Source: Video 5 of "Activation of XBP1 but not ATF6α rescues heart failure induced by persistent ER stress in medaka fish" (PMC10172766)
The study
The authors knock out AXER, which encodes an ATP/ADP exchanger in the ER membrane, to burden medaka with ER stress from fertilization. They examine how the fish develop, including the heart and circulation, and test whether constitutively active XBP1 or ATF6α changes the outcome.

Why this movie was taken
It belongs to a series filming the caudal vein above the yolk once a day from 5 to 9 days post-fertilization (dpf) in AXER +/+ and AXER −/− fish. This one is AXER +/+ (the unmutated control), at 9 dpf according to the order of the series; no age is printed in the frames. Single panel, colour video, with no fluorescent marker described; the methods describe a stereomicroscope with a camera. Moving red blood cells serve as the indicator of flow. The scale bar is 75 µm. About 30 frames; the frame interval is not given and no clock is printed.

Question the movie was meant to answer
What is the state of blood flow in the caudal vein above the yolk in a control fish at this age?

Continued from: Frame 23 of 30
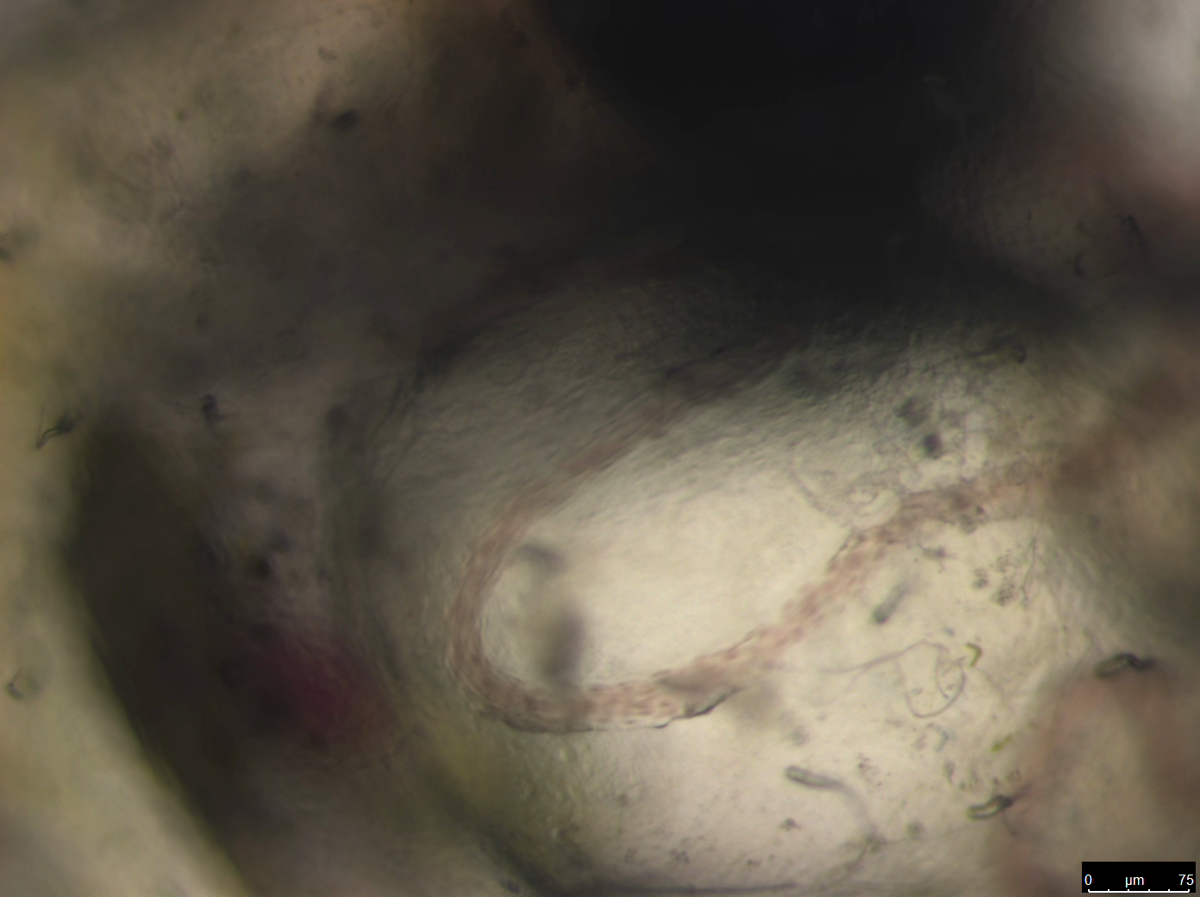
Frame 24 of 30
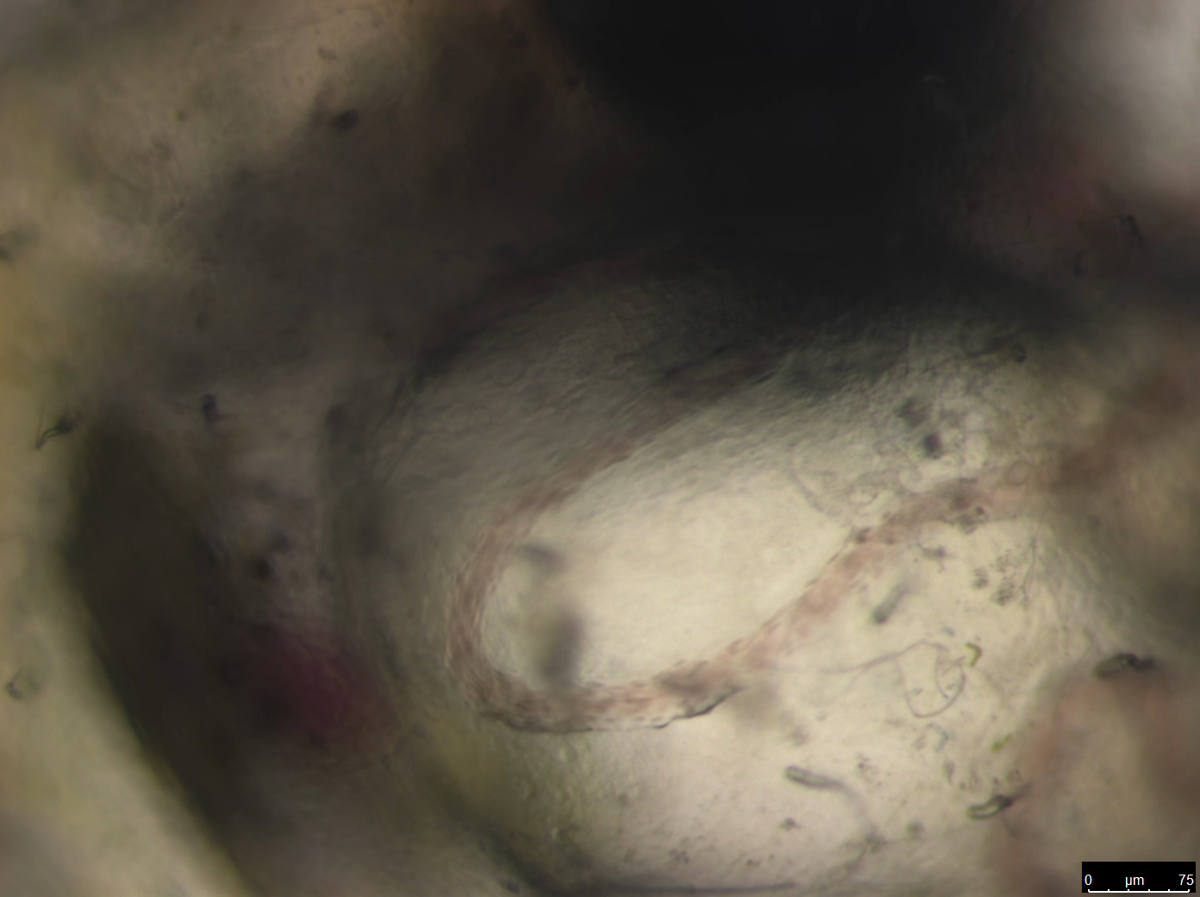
The deeper structure refills on the side nearest the dark tissue, where the suggested four-frame cycle placed it. Haemoglobin colour returns to the area that was grey-brown a frame ago and the bright far side shrinks back, while the overlying pigment processes stay put. Refillings at frames 4, 8, 12, 16, 20 and now 24 make a regular beat more convincing and favour a heart chamber. A pulsing vessel is still possible, and aliasing could still hide the true rate.

Venous return stays in its slower phase, with red cells advancing about 35 µm in the same direction, as in the other filling frames. The two limbs again look different, now the other way round. Cells around the bend separate into lengthwise lines, while those beyond the dark process merge into smoother streaks. This repeated mismatch supports local packing or cell depth as its cause. Beside the process, a few cells line the wall across a paler, probably plasma-rich layer, within an unchanged calibre.

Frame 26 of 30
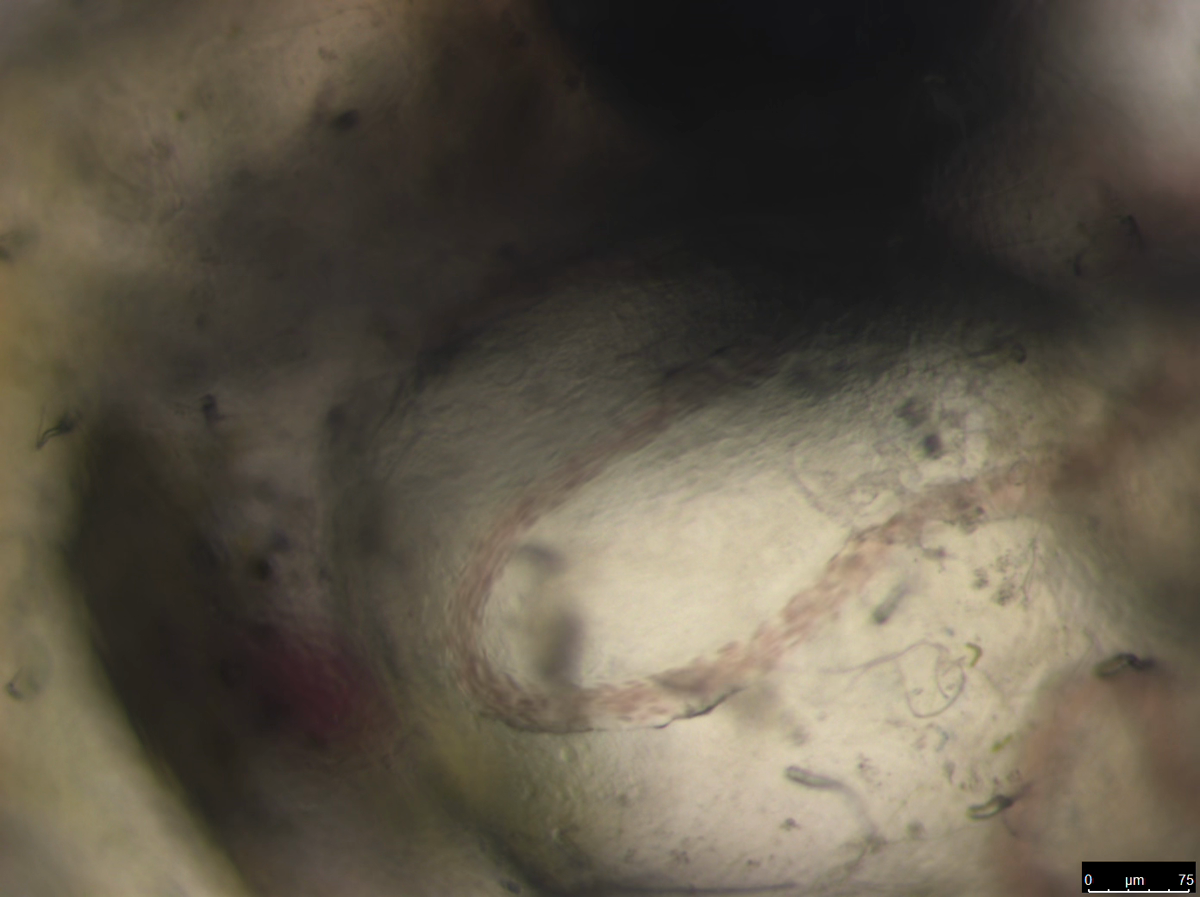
The deeper structure empties again, slightly later than four even frames would place it. It stays full beside the dark tissue at frame 25, although its middle begins to pale, and the near side is grey-brown by frame 26, with some redness left toward the far side and the overlying pigment in place. The cycle is therefore probably a little longer than four frames. Its repetition further favours a beating heart chamber, although aliasing could still hide the true rate.

Venous return quickens during this emptying. Red cells advance about 36 µm into frame 25 and about 41 µm into frame 26, in the same direction, as they did when the structure emptied at frames 13, 17 and 22. Erythrocytes beyond the dark process, still smeared at frame 25, become short, separate cells with plasma-rich gaps by frame 26, and those around the bend show fine lengthwise lines, so crisper cells again accompany faster flow.

The few cells lining the wall beside the process have moved on, leaving a clearer plasma-rich margin in a vein of unchanged calibre.

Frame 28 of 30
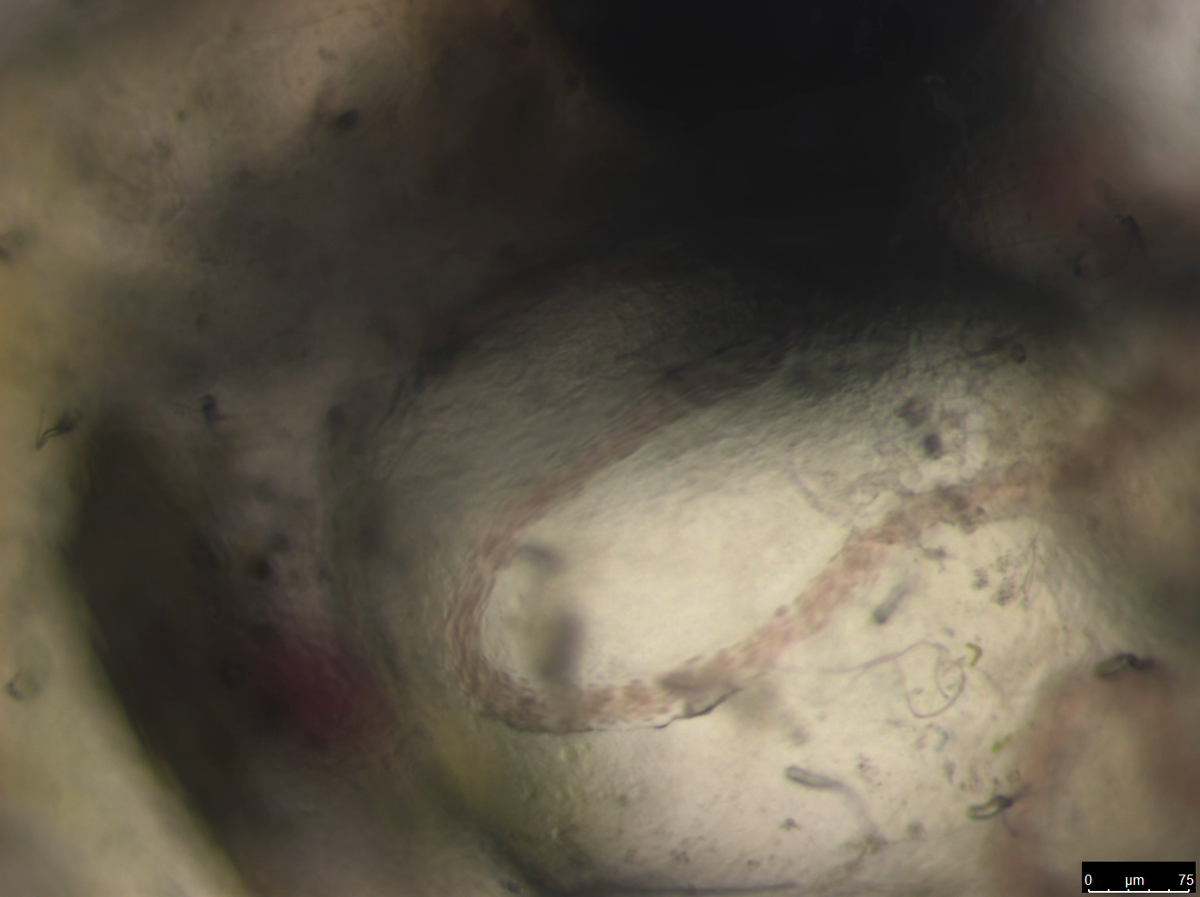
The deeper structure refills close to the four-frame cycle, and venous return slows with it. The structure stays grey-brown beside the dark tissue through frame 27, then haemoglobin colour returns there by frame 28 and the bright far side shrinks back, while the overlying pigment holds still. After frames 16, 20 and 24, this is another evenly spaced refilling, which keeps a beating heart chamber the best explanation. The chamber's identity and true rate remain unproven.

Red cells advance about 39 µm into frame 27, while the structure is empty, but only about 32 µm into frame 28 as it fills, always in the same direction. The slowing matches the earlier fillings, so it probably reflects the phase of the heartbeat. Cells beyond the dark process, short and separate through frame 27, merge into a smoother, denser column by frame 28, but those around the bend still form distinct, slightly wavy lengthwise lines, a difference that packing or cell depth explains. The lumen keeps its calibre and stays well supplied.

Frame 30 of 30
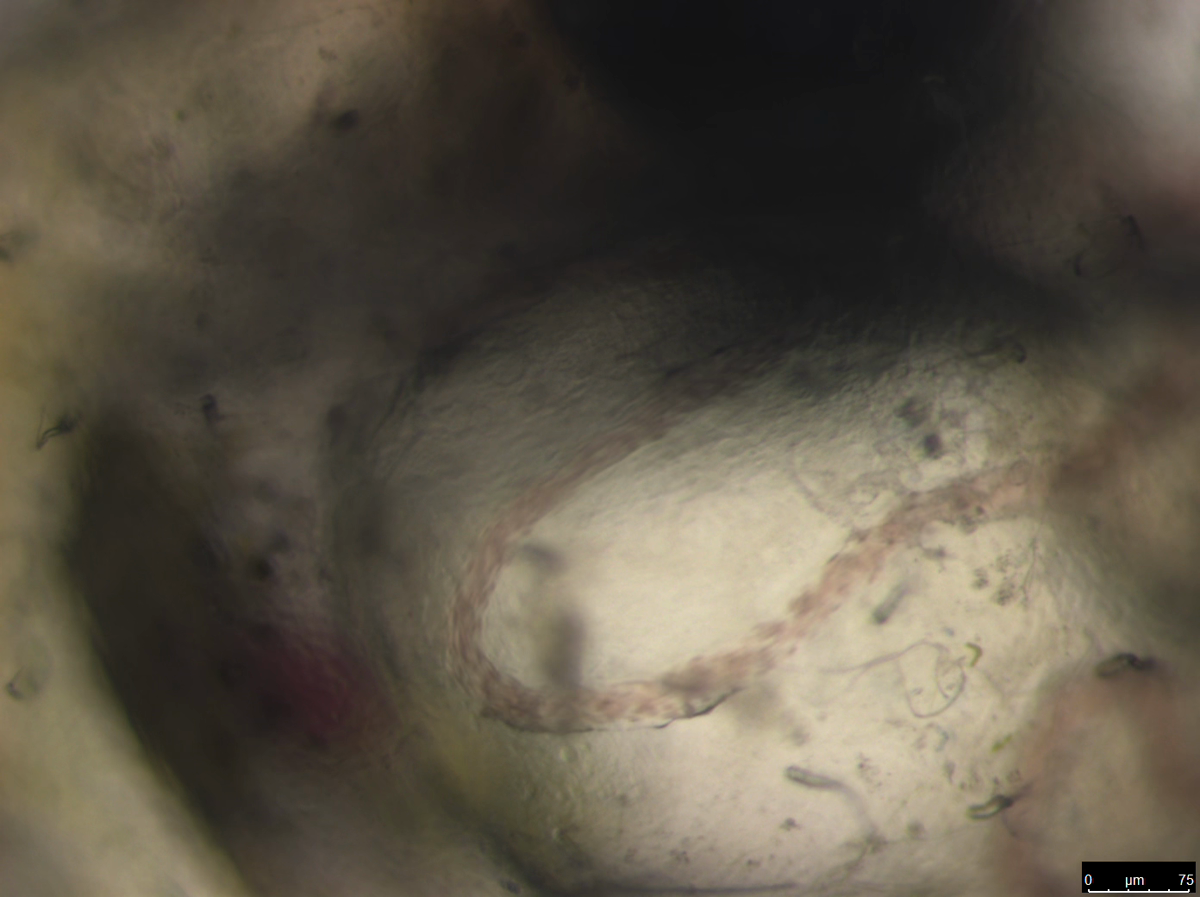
The deeper structure empties once more, again over slightly more than four frames since the last time. It is still full beside the dark tissue at frame 29 and turns grey-brown there by frame 30, with redness left toward the far side and the overlying pigment in place. A beating heart chamber remains the best explanation, with its identity and true rate unproven.

Red cells in the vein advance about 38 µm per frame through these two frames, faster than the 32 µm of the last filling. The column beyond the dark process breaks into clusters with plasma-rich gaps, which uneven packing explains.

Over the whole movie, this control fish keeps an open vein of steady calibre with continuing one-way flow and no stasis. Blood runs from the arm beside the dark tissue, round the bend and past the dark process, at about 36 µm per frame on average, slower as the deeper structure fills and faster as it empties. Speed per second stays undetermined without a frame interval, and any effect of AXER loss requires comparison with the mutant.

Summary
In this control medaka, the caudal vein carries nucleated red cells over the yolk. It is known to return blood from the tail to the venous end of the heart, which pumps it onward. Endothelium keeps the path open, and the red cells' haemoglobin makes flow visible.

Red cells kept moving from frame 1 to frame 30, while the wall and the dark process beside it stayed in place, in a lumen of steady calibre of roughly 25–30 µm. They ran one way, from the arm beside the dark tissue, round the bend, past the dark process and along the limb beyond, advancing about 36 µm per frame. Plasma-rich gaps came and went, as at frames 11 and 30, but no stretch emptied. Streaked or granular cells did not track speed, so packing and depth probably shaped their look.

A deeper blood-filled structure refilled on its near side at frames 4, 8, 12, 16, 20, 24 and 28, with emptyings between, a cycle of about 4.1 frames. Venous flow pulsed with it, at about 32–34 µm per frame while it filled and 38–39 µm while it emptied. It is probably a heart chamber. Times in seconds are unknown.

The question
The control fish has continuing, well-supplied blood flow in the caudal vein, with no stasis, blockage or collapse. The movie answers this clearly: the red-cell pattern advances in the same direction throughout, and the vessel does not change.

Flow is also mildly pulsatile, in step with the deeper structure. The size of a single frame's step is uncertain by several µm, so the pulse rests on its repetition over seven cycles. Absolute speed needs the frame interval. The age comes from the order of the series, and this is one fish. In the companion movies, placed by the same order, red cells also stream in a control at 8 dpf, creep about 3 µm per frame in an AXER −/− fish at 7 dpf and do not advance in one at 9 dpf. The contrast fits a circulation that fails without AXER, if the frame intervals match, but does not show why.

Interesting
1. Venous return is slower as the deeper structure fills and faster as it empties. If it is a ventricle, the atrium may draw blood from the vein while the ventricle contracts. I am fairly sure of the rhythm, less of the identity. If the beat were near the 175 per minute reported for medaka around hatching at 28 °C (PMC7005164), red cells would travel roughly 0.4 mm/s. Faster filming with a known interval, focused on that structure, would test both and exclude aliasing.

2. A dark process follows the outer wall of the bend, and a plasma-rich margin often separates it from the red cells (frames 11, 16 and 23). It may be a melanophore using the vessel as a track; in related fish, pigment cells gather along yolk vessels. The margin could be a cell-poor layer shaped by flow. I am fairly unsure of both. Endothelial and pigment-cell reporters with a plasma tracer would show the true wall.

3. A blurred dark body inside the bend slides about 10 µm toward the apex of the bend between frames 16 and 25, without following the beat. It may be a pigment cell displaced by slow yolk or body movement, since the vein itself stays put. Confidence is low; focal stacks over time, with and without a paused heart, could separate the causes.

